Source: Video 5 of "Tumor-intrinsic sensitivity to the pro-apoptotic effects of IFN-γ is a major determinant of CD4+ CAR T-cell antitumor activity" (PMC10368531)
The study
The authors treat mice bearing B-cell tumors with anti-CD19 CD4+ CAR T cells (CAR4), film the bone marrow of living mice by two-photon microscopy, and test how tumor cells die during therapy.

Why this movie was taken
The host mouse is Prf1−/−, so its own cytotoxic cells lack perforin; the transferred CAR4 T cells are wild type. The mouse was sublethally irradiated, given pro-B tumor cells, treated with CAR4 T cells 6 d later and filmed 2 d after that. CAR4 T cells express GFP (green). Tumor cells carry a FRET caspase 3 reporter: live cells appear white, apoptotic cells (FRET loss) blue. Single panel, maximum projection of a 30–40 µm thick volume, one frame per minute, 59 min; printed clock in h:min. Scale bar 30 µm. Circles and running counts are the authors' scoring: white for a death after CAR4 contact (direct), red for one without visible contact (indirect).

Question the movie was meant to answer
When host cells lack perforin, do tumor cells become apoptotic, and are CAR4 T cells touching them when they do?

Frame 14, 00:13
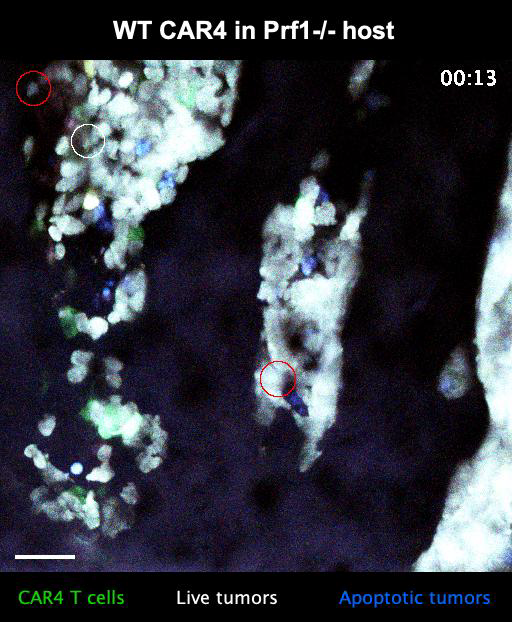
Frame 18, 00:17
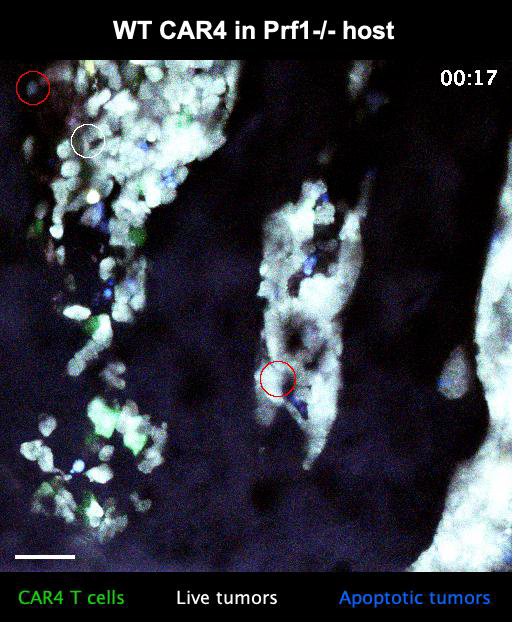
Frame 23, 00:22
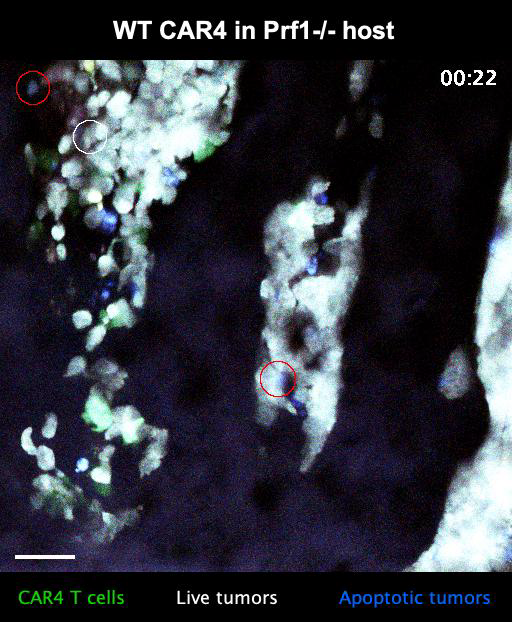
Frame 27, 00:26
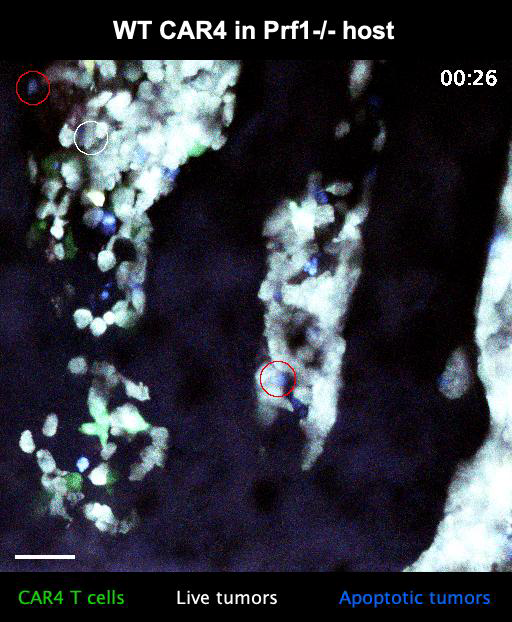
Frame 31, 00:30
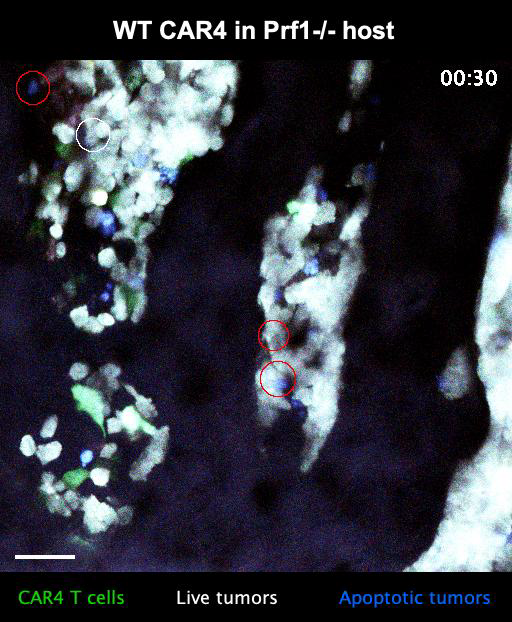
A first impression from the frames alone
A contact-free death shows a slow FRET drift followed by a steep conversion. Seen: this cell stands alone, so overlap cannot mimic the change. Its FRET falls gradually from about 00:11 and then drops steeply between about 00:26 and 00:32, with no CAR4 cell close. Established: executioner caspase activation is usually switch-like. Inference: a slow lead-in may reveal sublethal caspase activity under a cytokine or death-receptor signal, and could distinguish this route from a granzyme hit. Bleaching, dimming or depth drift could also create a slow ratio change. This is one cell.

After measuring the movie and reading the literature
One tumor cell dies slowly, then fast
One tumor cell with no CAR T cell visibly touching it lost its live-cell color slowly for about twenty minutes and then quickly for about seven, but none of four other measured untouched deaths had such a long slow start, so it cannot be taken as the mark of contact-free killing.

One of the tumor cells that the authors scored as dying without CAR4 contact changes in two steps. Its red/blue ratio, used as the FRET readout, slides from 0.84 to 0.58 between about 00:05 and 00:26, then falls to about 0.23 by 00:33 and stays there. A two-slope curve beats a single sigmoid by more than any of 120 simulated noisy sigmoids, and the slow slope survives nine of nine measuring choices. The change is uniform over the cell.

What is untested comes first. Only compressed display colours are available; depth correction and raw stacks are not. No direct death in this movie could be traced, and nothing here manipulates IFN-gamma or death receptors. So the cause is inference.

The evidence on artefact is mixed. An isolated neighbour does not share the fall, even though its brightness varies severalfold, which argues against bleaching. During the slow phase blue rises while red falls, as FRET loss should do. But a living cell in Video 2 drifted at the same rate for its first 20 min as it brightened. In the main movie a live island dipped and recovered, and three of six automatically chosen non-target windows drifted by 0.008/min or more, one of them downward. In the steep phase red collapses without a matching rise in blue. I therefore give an optical contribution about 30%.

The proposed link to the contact-free route is not supported. Of five measured indirect deaths, one has the long lead-in; four do not, though one of these (r6) has a weak slow-then-faster shape. None of three direct deaths in Video 2 has it. That last count does not speak against the reader's idea, but with three cells it says little for it. The 15-85% change took 4-11 min in four indirect deaths and 6-11 min in three direct ones, against 22 min here; three of these seven traces are cut off at one end. Videos 3 and 4 were too crowded. An IFN-gamma-treated cell in Fig. 5g converts between 3.5 and 8.5 min.

The paper treats FRET loss as present or absent in the passages and figures I opened. Staged or gradual caspase kinetics are known in cultured cells, and reporter cleavage from about 20 min before death occurs under NK attack, so a lead-in does not exclude granzyme.

My reading: probably a slow onset in one cell, with possible optical contribution, and no evidence for a separate route.

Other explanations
1. Optical drift (depth, projection, vignetting) makes some or all of the slow part, about 30%. For: live-stage r6 in Video 2 fell 1.06 to 0.89 over f1-20 at -0.0113/min as it brightened, then stayed near 0.85-0.90 until about f50; the live island and 3 of 6 non-target windows in the main movie also drifted; in the steep phase red falls without a matching blue rise. Against: in r6 both channels rose, here they diverge; nearby isolated cell does not fall; this cell does not recover.
2. Bleaching, about 2%: the neighbour and most windows do not fall.
3. Overlap or blue background, about 4%: cell isolated, change uniform, background blue up about 3 versus 20 units.
4. Lead-in specific to a cytokine or death-receptor route, about 4%. For: 0 of 3 direct deaths show it. Against: 4 of 5 indirect deaths lack it; the IFN-gamma culture example converts between 3.5 and 8.5 min (Fig. 5g), though stills cannot exclude a faint earlier drift.
5. Hidden contact (not exclusive with the above): T cells above or below the 30-40 um volume, or before filming, cannot be excluded.

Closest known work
Nearest: PMC3503975 (opened, passages): FRET in single HeLa cells after Fas ligation, two caspase-8 stages with rapid caspase-3 activation between, and gradual spread of caspase-8 activity. Same: staged caspase kinetics in one cell. Left as new: only that one contact-free death in CAR4-treated marrow shows a two-step ratio.
PMC3103529 (opened, passages): DEVD FRET cell lines, 'gradual' and 'sudden' drug groups over hours; drugs, population readout.
PMC6092488 (opened, passages): NK-engaged targets, reporter cleavage from about 20 min before death. A lead-in of similar length with granzyme-cleavable reporters, so it does not exclude granzyme; in vitro, with contact.
PMC10837176 (opened, passages): CAR T killing, Fas described as slower; time to kill only.
PMC7681101 (opened, passages): intravital caspase-3 FRET under CTL attack; no lead-in shape found.
PMC10368531 (source, passages): same reporter; binary timing.
PMC2592357 was tried and was not available.

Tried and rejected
Rejected as sole causes: bleaching and display offset (neighbour), measuring radius/background, noisy single sigmoid, partial overlap. Repeated frames: only frozen tail f60-65.
Not decisive or not used: Videos 3-4 tracks: Video 4 red cell 0.98 to 0.58 between windows f30 and f38 (crowded); Video 4 direct 0.81 to 0.66 by f9 then 0.67-0.75; Video 3 direct 0.87 to 0.72 late; second Video 3 direct showed no fall (tracker on mixed cells). W2 before f32 and r3 before f38 lost; r5 overlaps; r1 already converting; Video 2 (103,532) two objects; Video 1 indirect ring not tracked; main 'live 2-4' hop or saturate.
Weaknesses of tracks kept: W1 already partly blue at f1 (lower bound); r6 and W3 not finished at movie end; r2 dim and noisy; Video 1 direct followed only to onset.

